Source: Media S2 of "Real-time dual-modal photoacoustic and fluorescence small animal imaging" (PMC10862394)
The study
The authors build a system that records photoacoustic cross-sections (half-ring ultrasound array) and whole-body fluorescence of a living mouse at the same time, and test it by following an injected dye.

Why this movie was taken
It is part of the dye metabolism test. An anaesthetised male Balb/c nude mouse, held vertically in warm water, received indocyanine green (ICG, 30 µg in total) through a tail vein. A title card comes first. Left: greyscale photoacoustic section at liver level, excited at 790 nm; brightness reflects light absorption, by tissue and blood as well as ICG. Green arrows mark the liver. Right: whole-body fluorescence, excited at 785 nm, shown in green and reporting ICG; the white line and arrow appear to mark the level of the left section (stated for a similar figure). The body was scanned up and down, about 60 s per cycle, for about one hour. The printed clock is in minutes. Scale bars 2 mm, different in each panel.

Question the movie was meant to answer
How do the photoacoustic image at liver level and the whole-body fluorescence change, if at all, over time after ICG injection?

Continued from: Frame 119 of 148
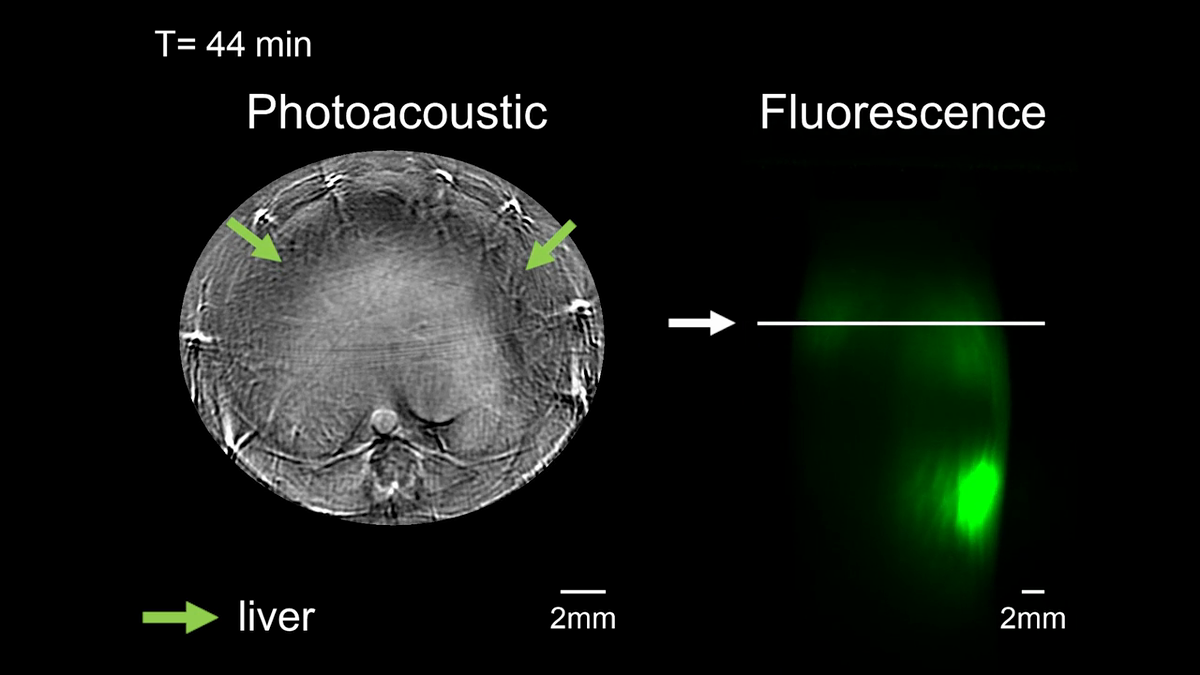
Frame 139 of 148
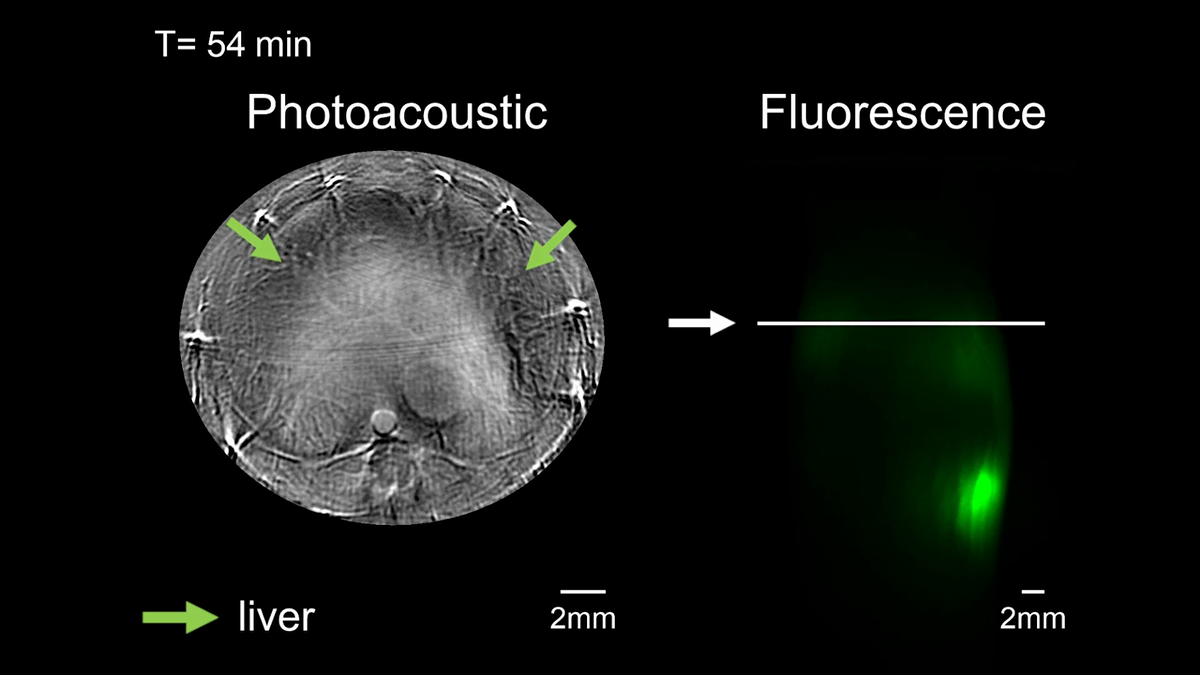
The gut loop loses much of its visible ICG a second time, while the liver approaches the end of its visible unloading. The loop is still saturated at 45 min, shrinks by 47 min, and by 48–49 min is a narrow streak without a saturated core. It then recovers slightly, leaving a bright core of roughly 2 by 3 mm at 54 min. A fast fall followed by partial return rules out bleaching as the main cause and again fits peristalsis shifting contents, or the loop moving deeper. In the study's companion section through this level, absorbing gut contents beneath the ventral wall lie about 2 mm deeper at 47–49 min than a few minutes earlier, then lie near the wall again at 50 min. Deepening could therefore explain the fall, but not why fluorescence stays low at 50 min. No new bright front shows where the rest went.

Both liver patches fade smoothly to a trace, as expected if hepatocytes have exported most of their dye, with bleaching still possible.

The liver's photoacoustic section changes little through 52 min apart from a shift at 48 min. At 53 min, and less so at 54, the vertebra, ribs and rounded body beside the aorta change together, so the altered parenchyma there is probably positional.

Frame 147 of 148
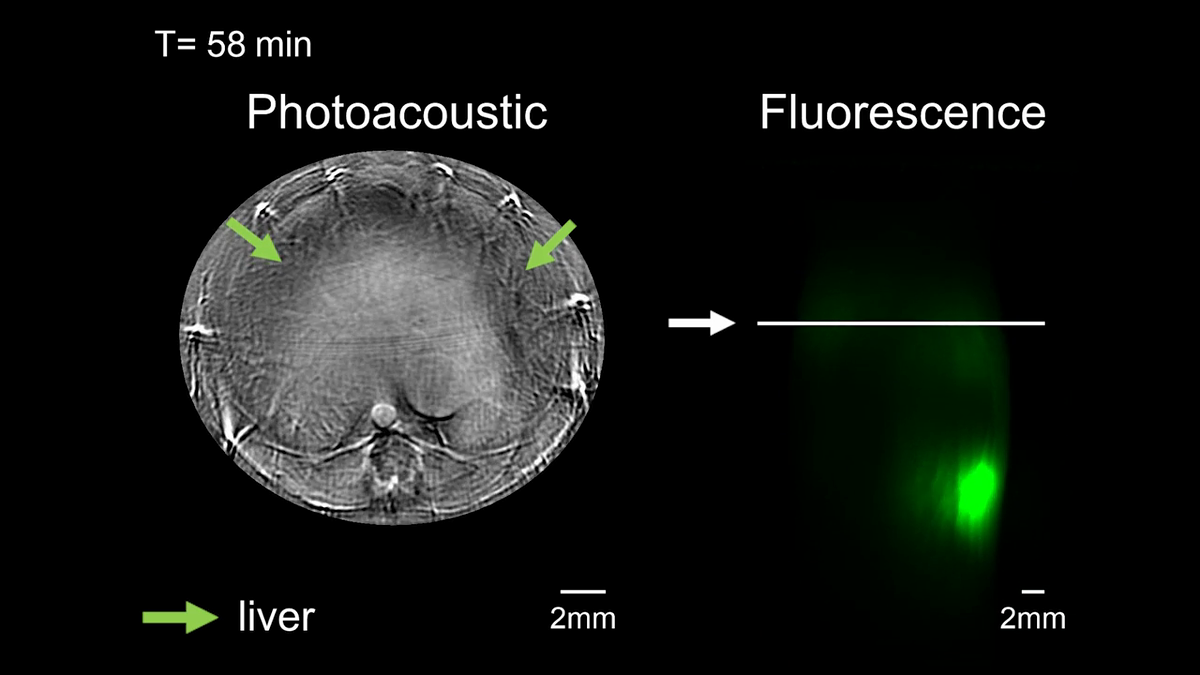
The presumed gut loop brightens yet again at the same site, while the liver is almost spent as a visible ICG source. The saturated core grows from roughly 2 by 3 mm to about 3 by 5 mm, almost entirely between 54 and 55 min, then changes little. With the liver patches only a fading trace and the flank tract scarcely visible, a fresh bile pulse is unlikely. More probably, peristalsis shuttles retained dye back, or the loop swings toward the body wall. After nearly an hour, much of the visible ICG has shifted from liver to probable intestine, with no bright front farther tailward. Slow transit is plausible: in rats, ICG fluorescence had reached only the duodenum and proximal small intestine 4 h after injection (PMC10771464).

The liver's photoacoustic section at 55 min lies close to the anatomy of time zero and 4 min; it shifts at 56 and returns by 57–58 min. Across these similar sections the deep parenchyma has given back roughly half of its early brightening, and some vessel branches are visible again, though fainter than before injection. Absorption thus appears to follow the dye's departure weakly. The change is only a few per cent, smaller drift in back muscle shows that display scaling or lighting may contribute, and haemoglobin probably supplies most of the remaining signal.

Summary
The mouse liver removes ICG from blood and exports it into bile; from other work, hepatocytes take it up by OATP/NTCP transporters and secrete it largely unchanged through MRP2 (PMC12926837). ICG fluorescence was nearly absent at 0–1 min and filled the trunk by 2 min, probably as protein-bound dye in plasma. By 3–4 min the liver brightened while the rest of the body dimmed, as expected if hepatocytes were extracting the dye. A short streak on the flank, present from 3 min, lengthened tailward by about 6 mm between 6 and 7 min, probably as dye-laden bile in the upper intestine, and its front then stopped. Between 15 and 16 min a compact mass brightened roughly 15 mm tailward of the marked level, where the study's companion section labels intestine. The liver faded smoothly to a trace by 58 min with a half-time near 15 min, fitting continued biliary export, with bleaching a possible contributor. The loop instead fluctuated: it collapsed by 25 min, returned by 29, shrank by 34, enlarged again by about 38, nearly vanished by 48–49 and brightened by 55.

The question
The movie answers this partly. Whole-body fluorescence changes clearly: almost dark at 0 min (frame 31), trunk-wide at 2 min (35), concentrated in liver at 4 min (39), shared by liver and probable intestine at 17 min (65), and mainly in the probable intestine at 58 min (147). Saturation hides the liver's peak.

The liver's photoacoustic section changes much less, but it does change. In similar sections at 0, 4 and 55 min (31, 39, 141), the deep parenchyma first brightens by about 6% on the display while vessel branches lose about a third of their contrast; by 55 min about half the brightening is gone and some branches are visible again. Matched sections from about 10 to 58 min show the same slow decline. This fits dye entering and leaving the parenchyma over a large haemoglobin signal. Section matching is imperfect and back muscle drifts slightly the same way, so display scaling or lighting may contribute. The larger changes at single times, such as 34 min (99), are positional, probably breaths or movement.

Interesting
1. The presumed gut loop dims and rebrightens repeatedly at one site. Peristalsis may shuttle retained dye, or the loop may swing toward and away from the body wall. The companion intestinal section supports moving contents: absorbing material near the ventral wall grows at 26–31 min as fluorescence returns, and lies about 2 mm deeper at 47–49 min when fluorescence is lowest. It is not a full explanation, because fluorescence stays low at 50 min when contents are near the wall again. Unmixed photoacoustic sections of this loop, with and without a motility blocker, could separate these.

2. The loop first brightens abruptly at 15–16 min, whereas the liver fades smoothly. This could mean pulsed bile release or local gathering of gut contents; I favour neither strongly. Gallbladder imaging, cholecystokinin stimulation or bile duct cannulation would test it, and dissection would show which gut segment it is.

3. Liver fluorescence falls by over four-fifths while the photoacoustic parenchyma falls by only a few per cent and stays above its starting level. Haemoglobin probably dominates absorption, but bleaching or a changed fluorescence yield could also lower fluorescence, and the two views sample different depths. In another mouse study using a larger dose of ICG, the liver's photoacoustic signal rose and returned to baseline (PMC13683954), so dose may matter here. I am confident of the mismatch, less of its cause. Multiwavelength unmixing at a fixed level and breathing phase, a scanned dye-free mouse, a less frequently illuminated mouse and ICG extraction from liver would test this.

